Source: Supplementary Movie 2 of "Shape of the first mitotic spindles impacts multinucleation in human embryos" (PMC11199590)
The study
The authors film donated, frozen-thawed human two-pronuclear zygotes with chemical live dyes, without injecting DNA or mRNA, to follow chromosomes and microtubules through the first mitosis and examine the nuclei afterwards.

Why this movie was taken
It is one of the representative recordings of the first mitosis in an unmanipulated human zygote. DNA is stained with SPY505-DNA and microtubules with SPY650-Tubulin; in the frames these appear to be green and magenta respectively (colours inferred, not stated). The paper says that cytoplasmic granules take up both dyes and that a sperm tail can be seen in the tubulin channel. Single panel, a 3D rendering of confocal stacks (60 sections, 1.25 µm apart) whose viewing angle or zoom may change. Stacks were taken every 10–20 min; 30 frames. No clock or scale bar is visible in the first and last frames.

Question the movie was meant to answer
How are the spindle and chromosomes arranged during the first mitosis of this zygote, and how is the DNA distributed as it divides?

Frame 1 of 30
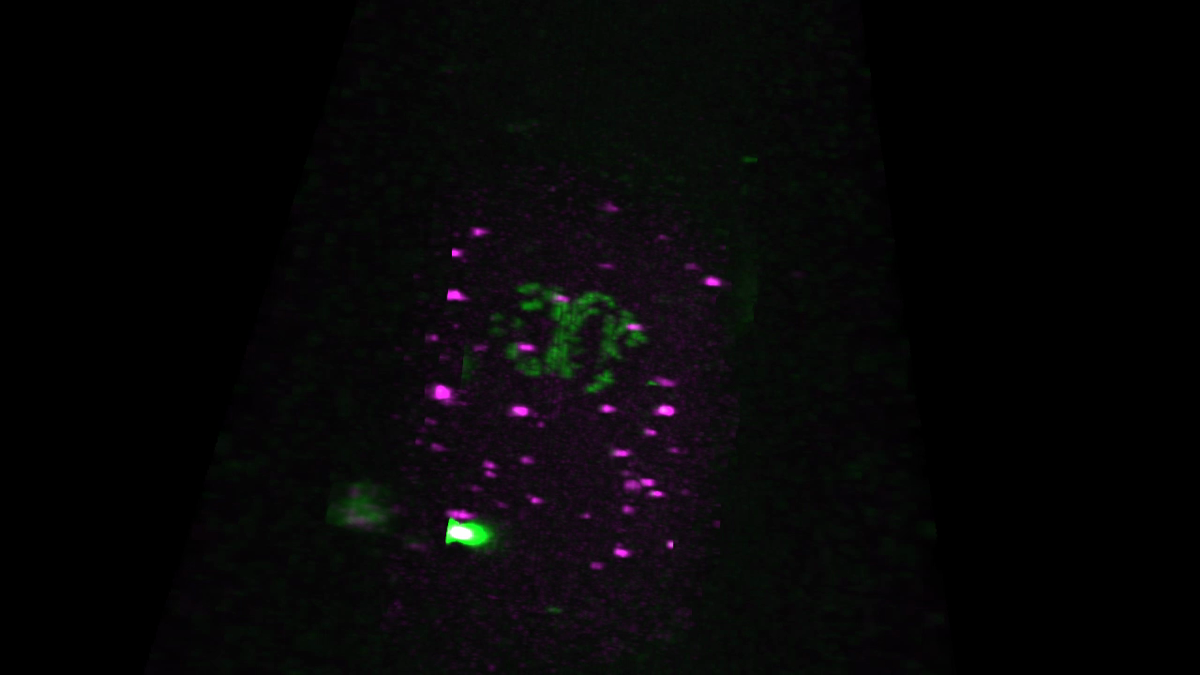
The system is a human zygote about to carry out its first mitosis. The maternal and paternal genomes begin in separate pronuclei. In other studies of human and bovine zygotes, these meet near the cell centre, often with chromatin gathered at the facing sides. After the nuclear envelopes break down, microtubules must capture both chromosome sets, align them and send one copy of each to each daughter. Errors here are common in human embryos and produce aneuploidy or extra nuclei, so this recording asks how the spindle organises the two genomes and whether all DNA is shared cleanly.

The zygote is now probably in late prophase. SPY505-DNA resolves short, separate threads and clumps, so the chromatin is already condensing, and they lie in two adjoining, roughly rounded territories, most likely the two pronuclei. Chromatin is densest along a band where the territories meet, with a hollow interior on one side, as expected if chromosomes still line an envelope; neither dye marks that envelope, so its integrity is uncertain. SPY650-Tubulin shows no spindle or clear aster yet. The scattered bright spots are probably dye-loaded cytoplasmic granules. The intense DNA-positive body away from the pronuclei and the fainter one nearby could be surplus sperm or polar-body material; this frame cannot tell which.

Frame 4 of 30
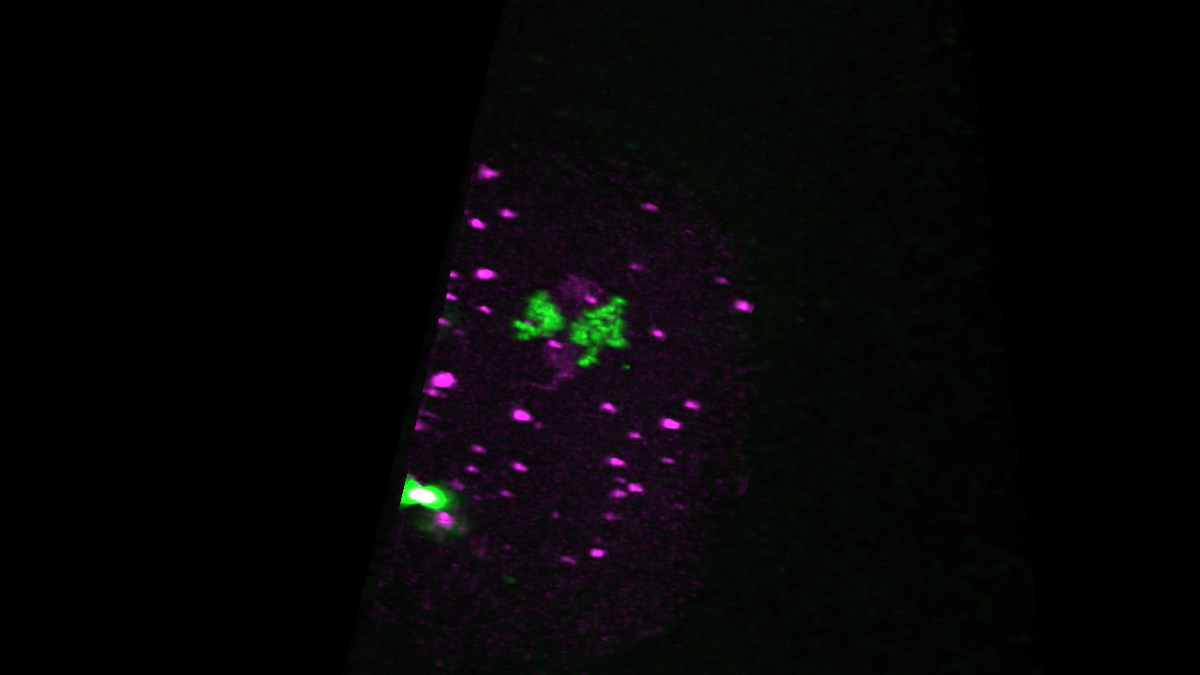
The zygote has entered prometaphase: both pronuclear envelopes have probably broken down, and microtubules are beginning to gather the two genomes. For the first two intervals the chromatin kept its two hollow territories. Then, within a single 10–20 min interval, the threads drew in to two compact, brighter DNA clusters with a gap between them. The loss of the hollow outline fits release from the envelopes, and the brighter SPY505-DNA fits tighter packing.

The zygote has also built two hazy SPY650-Tubulin masses at opposite ends of the cleft between the clusters. Their position suggests poles forming at the former pronuclear interface, but the frames do not yet show whether they serve one shared spindle or two adjacent ones. The genomes, presumably one maternal and one paternal, remain apart. A thin tubulin-positive thread, faintly visible earlier, reaches one mass and is probably the sperm tail, hinting that this pole holds a sperm-derived centriole. A tiny DNA-positive speck outside one cluster could be stray chromatin or a granule.

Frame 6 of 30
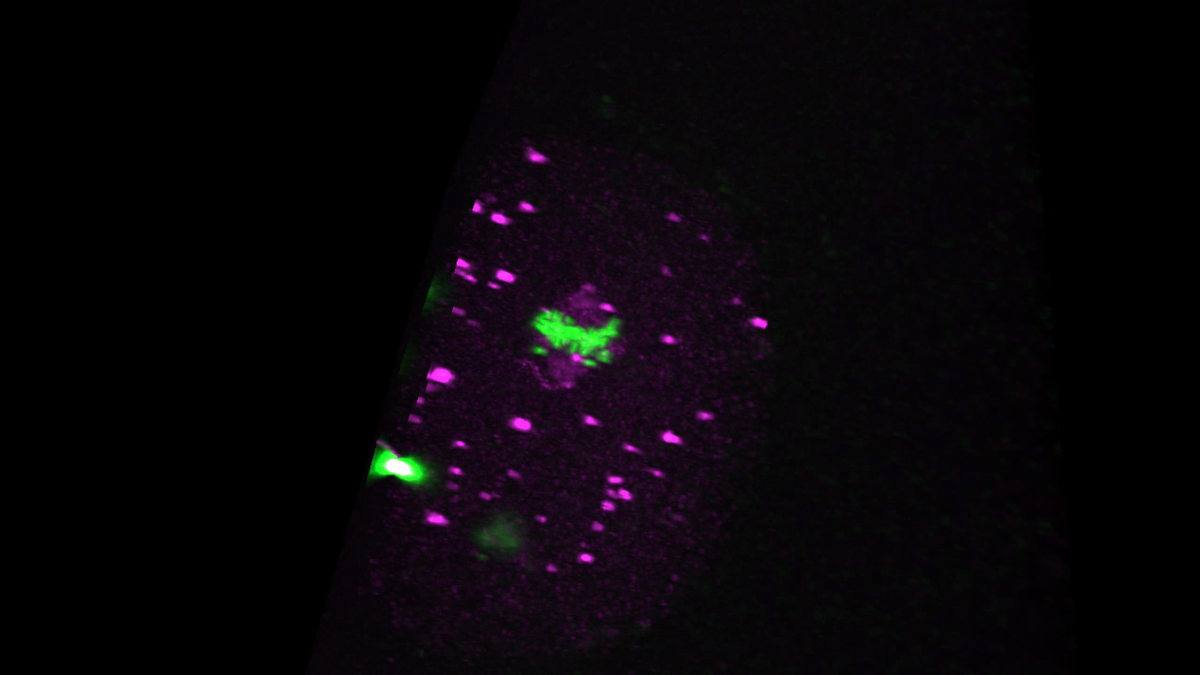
The zygote is congressing its chromosomes, drawing the two presumed parental sets into one array. The two SPY505-DNA clusters first touched across the cleft, and one interval later formed a continuous, slightly bowed band. The two SPY650-Tubulin masses kept their places on opposite faces of this band, which makes two adjacent spindles less likely, though a dual spindle that had just merged would look similar. A third, much smaller tubulin focus also appeared at the outer edge of the cluster farther from the sperm tail, and it persists at that corner of the band, so the array may not be simply bipolar. It could be an extra pole, or a tuft of microtubules made around chromosomes. Microtubules from the poles are probably capturing sister kinetochores and moving chromosomes toward the middle. This dye cannot tell the parental genomes apart.

Alignment is incomplete: the band is ragged, and small DNA pieces lie off it toward the pole that still carries the probable sperm tail. These are probably late-congressing chromosomes rather than losses. The earlier isolated speck is no longer distinct, so it may have joined them or left view.

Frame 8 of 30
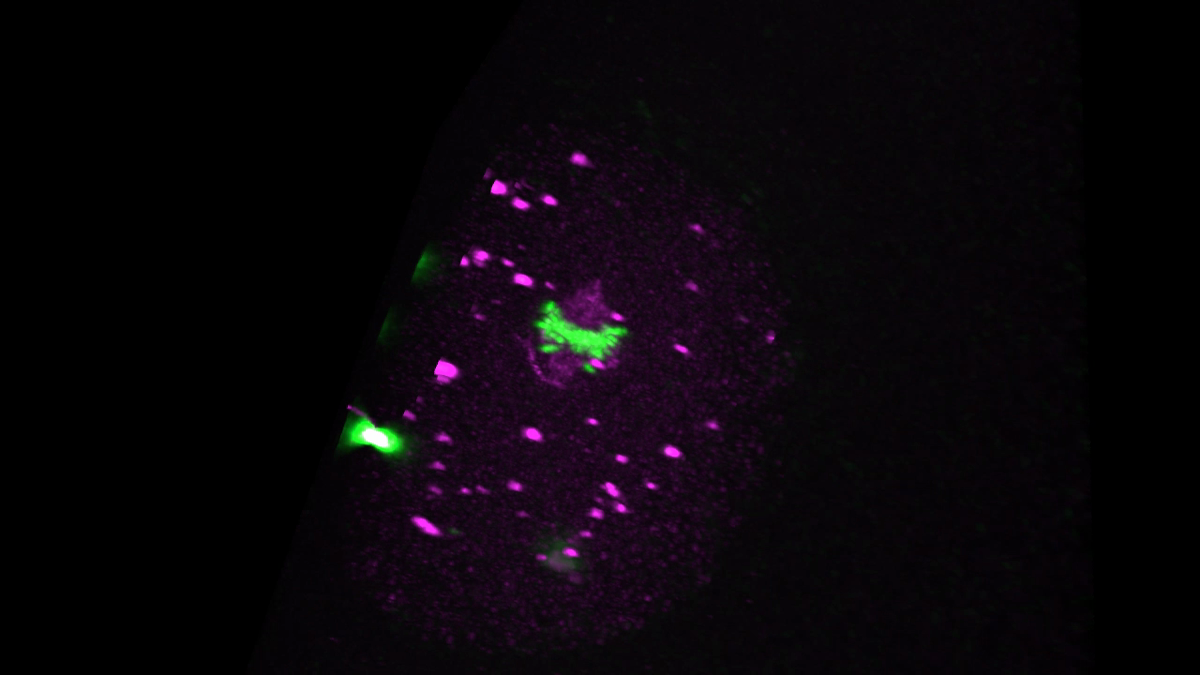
The zygote is still in prometaphase, holding its chromosomes mainly between two large tubulin masses without completing alignment. Over two intervals, about 20–40 min, the SPY505-DNA band thinned somewhat in its middle but stayed bowed. Its outer ends flare toward the pole without the sperm tail, and a few short pieces remain on the opposite side, near the band's edges. Central chromosomes are therefore probably balanced between the poles, while peripheral ones still lack stable attachment. A tilted, ring-like plate could also give this bowed outline. No sister separation is visible, so the spindle checkpoint is probably still delaying anaphase.

The SPY650-Tubulin mass at the pole without the sperm tail now tapers away from the chromosomes, suggesting that motors and crosslinkers are focusing microtubule ends there. The other mass remains broader. The small third focus persists and now lies on the sperm-tail side of the band, near its far edge, so a third pole may be competing for chromosomes; a granule beside it makes its strength hard to judge. The probable sperm tail still curves along the flank of the broader mass and ends near that pole, strengthening the link to a sperm-derived centriole, although no centriole is labelled.

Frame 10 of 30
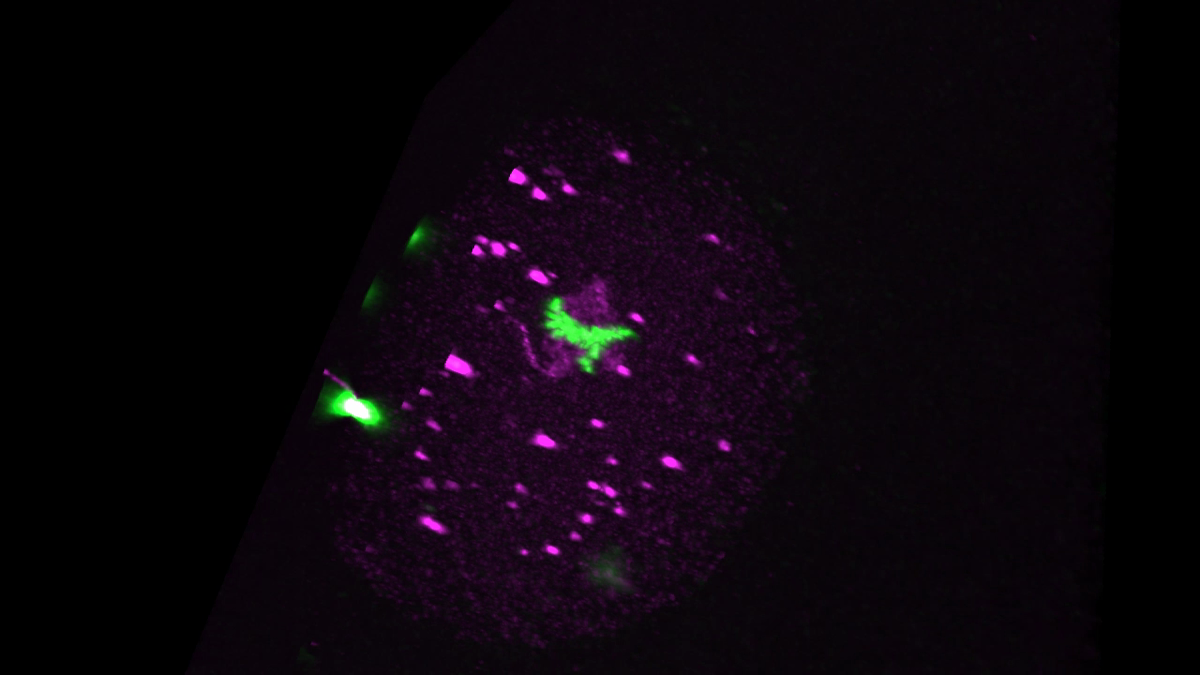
The zygote now appears to be organising its chromosomes around three poles. Over two intervals, the SPY505-DNA band gained an arm from its middle toward the sperm-tail side, first as a thin projection and then as a clearer column, giving the chromosomes a Y-like outline. A separate piece near one edge is no longer distinct and has probably joined the band or been hidden by it.

SPY650-Tubulin now lies in all three sectors between the arms: the broad mass opposite, the patch where the sperm tail ends, and a fainter patch across the new arm. This fainter patch lies where the small third focus had been since the clusters first touched, so the extra pole probably formed early and has grown, rather than splitting late from an aligned bipolar spindle. Chromosomes held between each pair of poles would produce the Y shape. Alternatively, lagging chromosomes may simply overlie one broad pole, or a tilted plate may look branched in projection. No anaphase separation is visible.

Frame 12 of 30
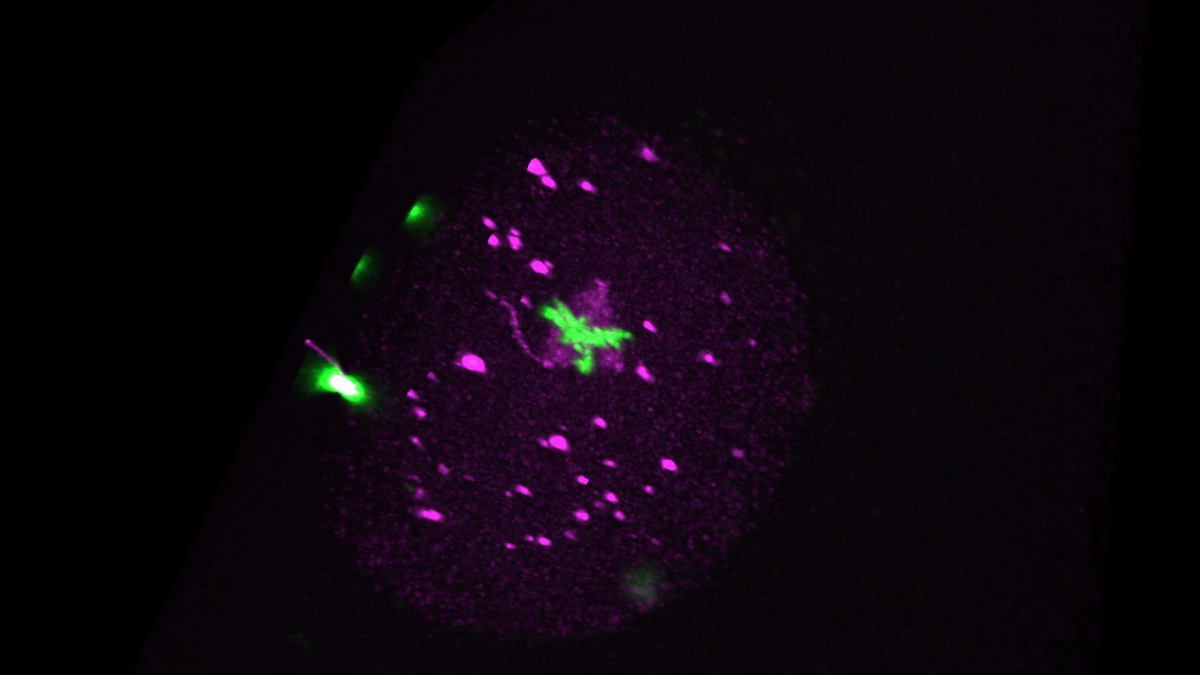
The zygote is holding its chromosomes in a stable three-armed arrangement, which strengthens the case for a tripolar spindle. Over two intervals, about 20–40 min, the SPY505-DNA arm between the two sperm-side tubulin patches neither retracted into the band nor detached, as a few late-congressing chromosomes might have done. One end of the original band, which had curled toward the broad pole, now lies straighter, making the Y more open. SPY650-Tubulin still fills all three sectors, and the broad mass tapers to a small bright tip, consistent with a focused pole. Chromosomes probably sit where pulls from neighbouring poles balance, but a tilted plate is not excluded. No sister separation is visible, so anaphase has not visibly begun. If all three poles stay active, sisters could be pulled three ways.

The intense DNA-positive body at the zygote's edge carries a thin tubulin-positive tail, so it is most likely an extra sperm, perhaps held in the zona, rather than polar-body material.

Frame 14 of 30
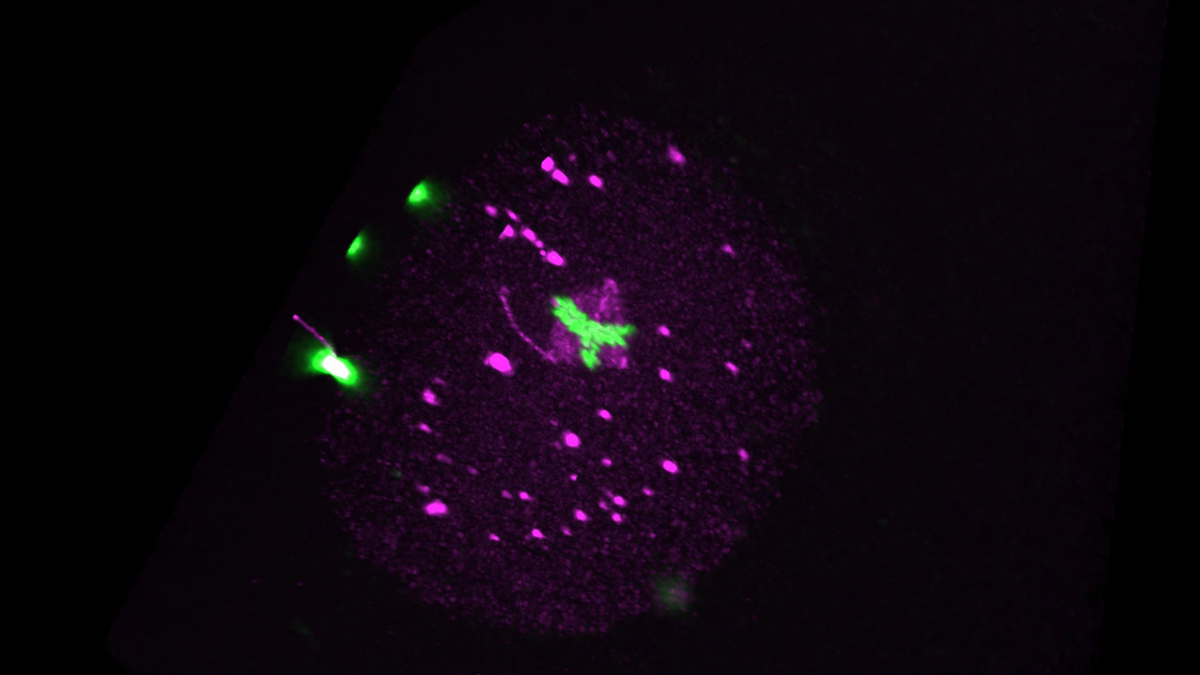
The zygote is still in a metaphase-like state, and its spindle is now most simply read as tripolar. Over two intervals, about 20–40 min, the SPY505-DNA plate kept its three arms, while SPY650-Tubulin in the weakest sector became a distinct patch that ends in a small bright spot away from the chromosomes. All three sectors now look like wedges between chromosome arms, which a single tilted bipolar plate would not readily produce. The arms have become slightly more compact and even-edged, suggesting that more chromosomes are now held between neighbouring poles.

The sperm tail still ends at one pole, so a sperm-derived centriole may organise it; the origin of the extra pole remains unknown. No arm has visibly split, so sisters are probably still joined. Attachment to any two of the three poles could satisfy the checkpoint, because it senses kinetochore attachment rather than pole number; the delay may therefore end without the geometry being corrected.

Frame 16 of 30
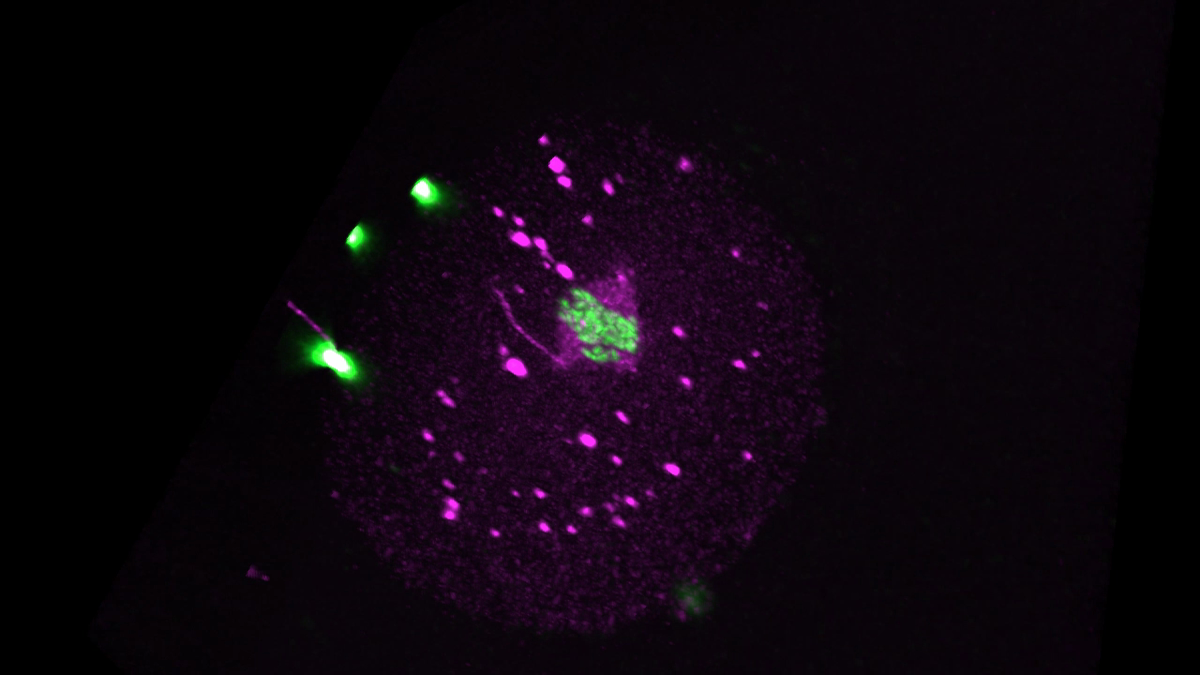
The zygote has probably just entered anaphase, with its chromosomes starting to separate on a spindle that still has three poles. The three-armed SPY505-DNA plate held its shape for one interval. Within the next 10–20 min it loosened into a wider patch of many short pieces with dark gaps, filling much of the space between the former arms. The sperm tail and tubulin sectors barely moved, so a change of viewing angle is unlikely to explain this.

The likely cause is checkpoint release: APC/C activation lets separase cut cohesin, freeing sister chromatids along all three arms at once. SPY650-Tubulin still marks three corners, one where the sperm tail ends, so the extra pole was apparently not corrected first. Sisters from different arms would then move toward different pairs of poles, which could blur the plate rather than give two clean sets. No discrete daughter groups are visible yet, so abrupt loss of alignment without full anaphase remains possible.

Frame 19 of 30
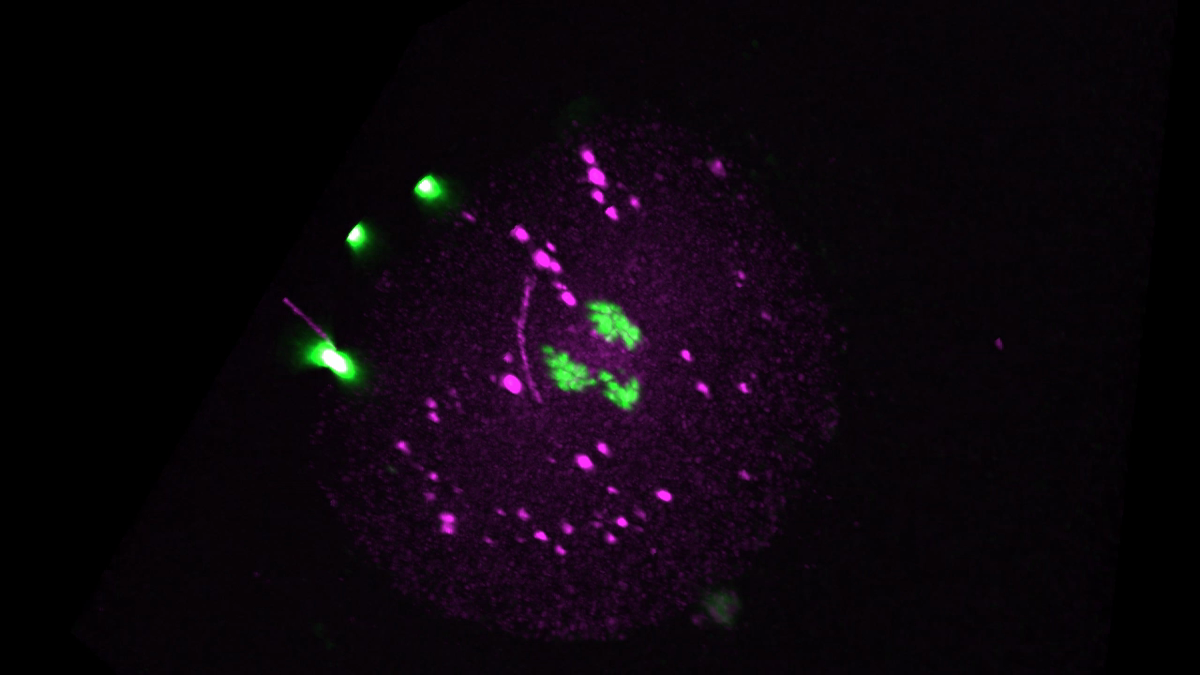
The zygote is in anaphase and is dividing its chromosomes into three sets instead of two, which confirms that the loosening seen earlier was the start of separation. Within one 10–20 min interval, the SPY505-DNA patch split into one set moving toward the broad pole and two toward the sperm-side poles. By the current frame, the sets are farther apart and more compact. Each set faces one of the former tubulin sectors, and the sperm tail still ends beside one, so all three poles were probably pulling on kinetochores.

The two sperm-side sets have separated least, and a narrow strand of DNA still links them. It may be lagging chromosomes or unresolved chromatin, though overlap in projection is possible. The SPY650-Tubulin wedges have faded, leaving faint haze between the sets, as expected when kinetochore fibres shorten and a central spindle remains. With sisters shared among three poles, each set is probably aneuploid, but this dye cannot count chromosomes. No cleavage furrow is visible.

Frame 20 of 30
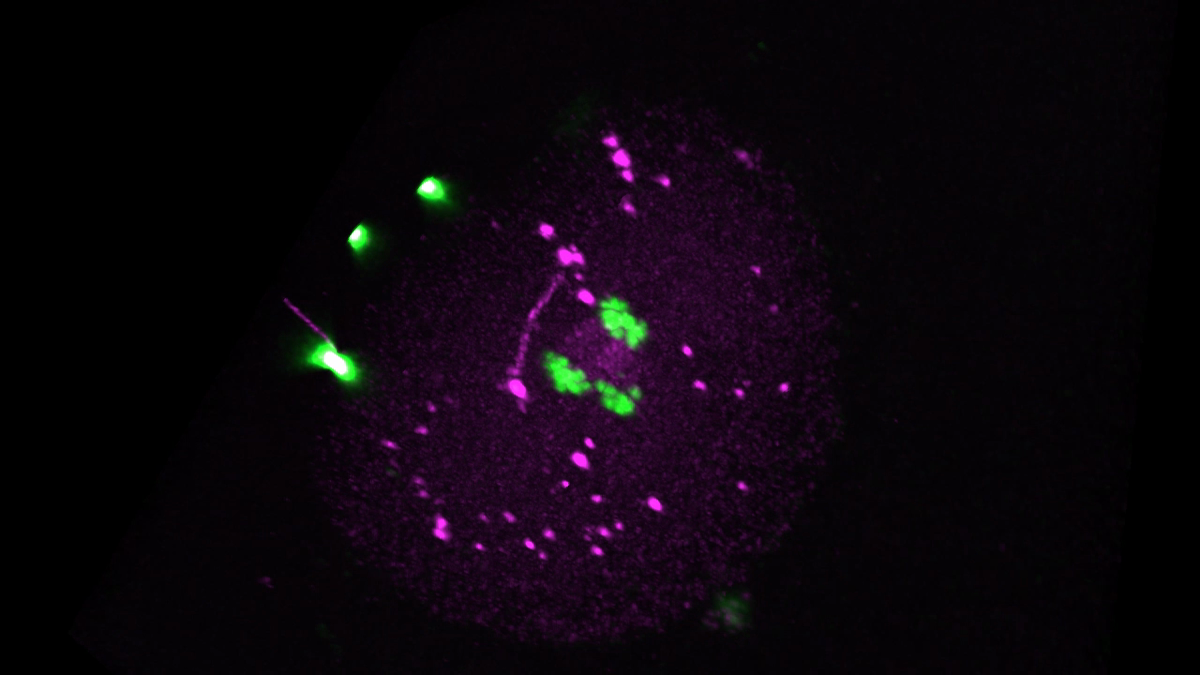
The zygote is in late anaphase, with its three chromosome sets tightening into separate masses. Over this interval, the set near the broad pole moved modestly farther from both sperm-side sets. Those two sets barely parted from each other, so separation remains unequal. SPY505-DNA now shows shorter, rounder lobes instead of protruding arms, as expected when chromosomes bundle before nuclear envelopes re-form. The strand between the sperm-side sets has shortened to a narrow near-contact, and a small lobe sits at the outer edge of one set. Incomplete separation could leave those sets close enough to share an envelope, but that is a guess.

SPY650-Tubulin haze is now clearer in the space enclosed by all three sets, probably central-spindle microtubules pushing them apart. The sperm tail's inner end has shifted outward from its neighbouring set, which fits pole movement. However, the tail tilted as nearby granules shifted, so cytoplasmic rotation may contribute. No cleavage furrow is visible.

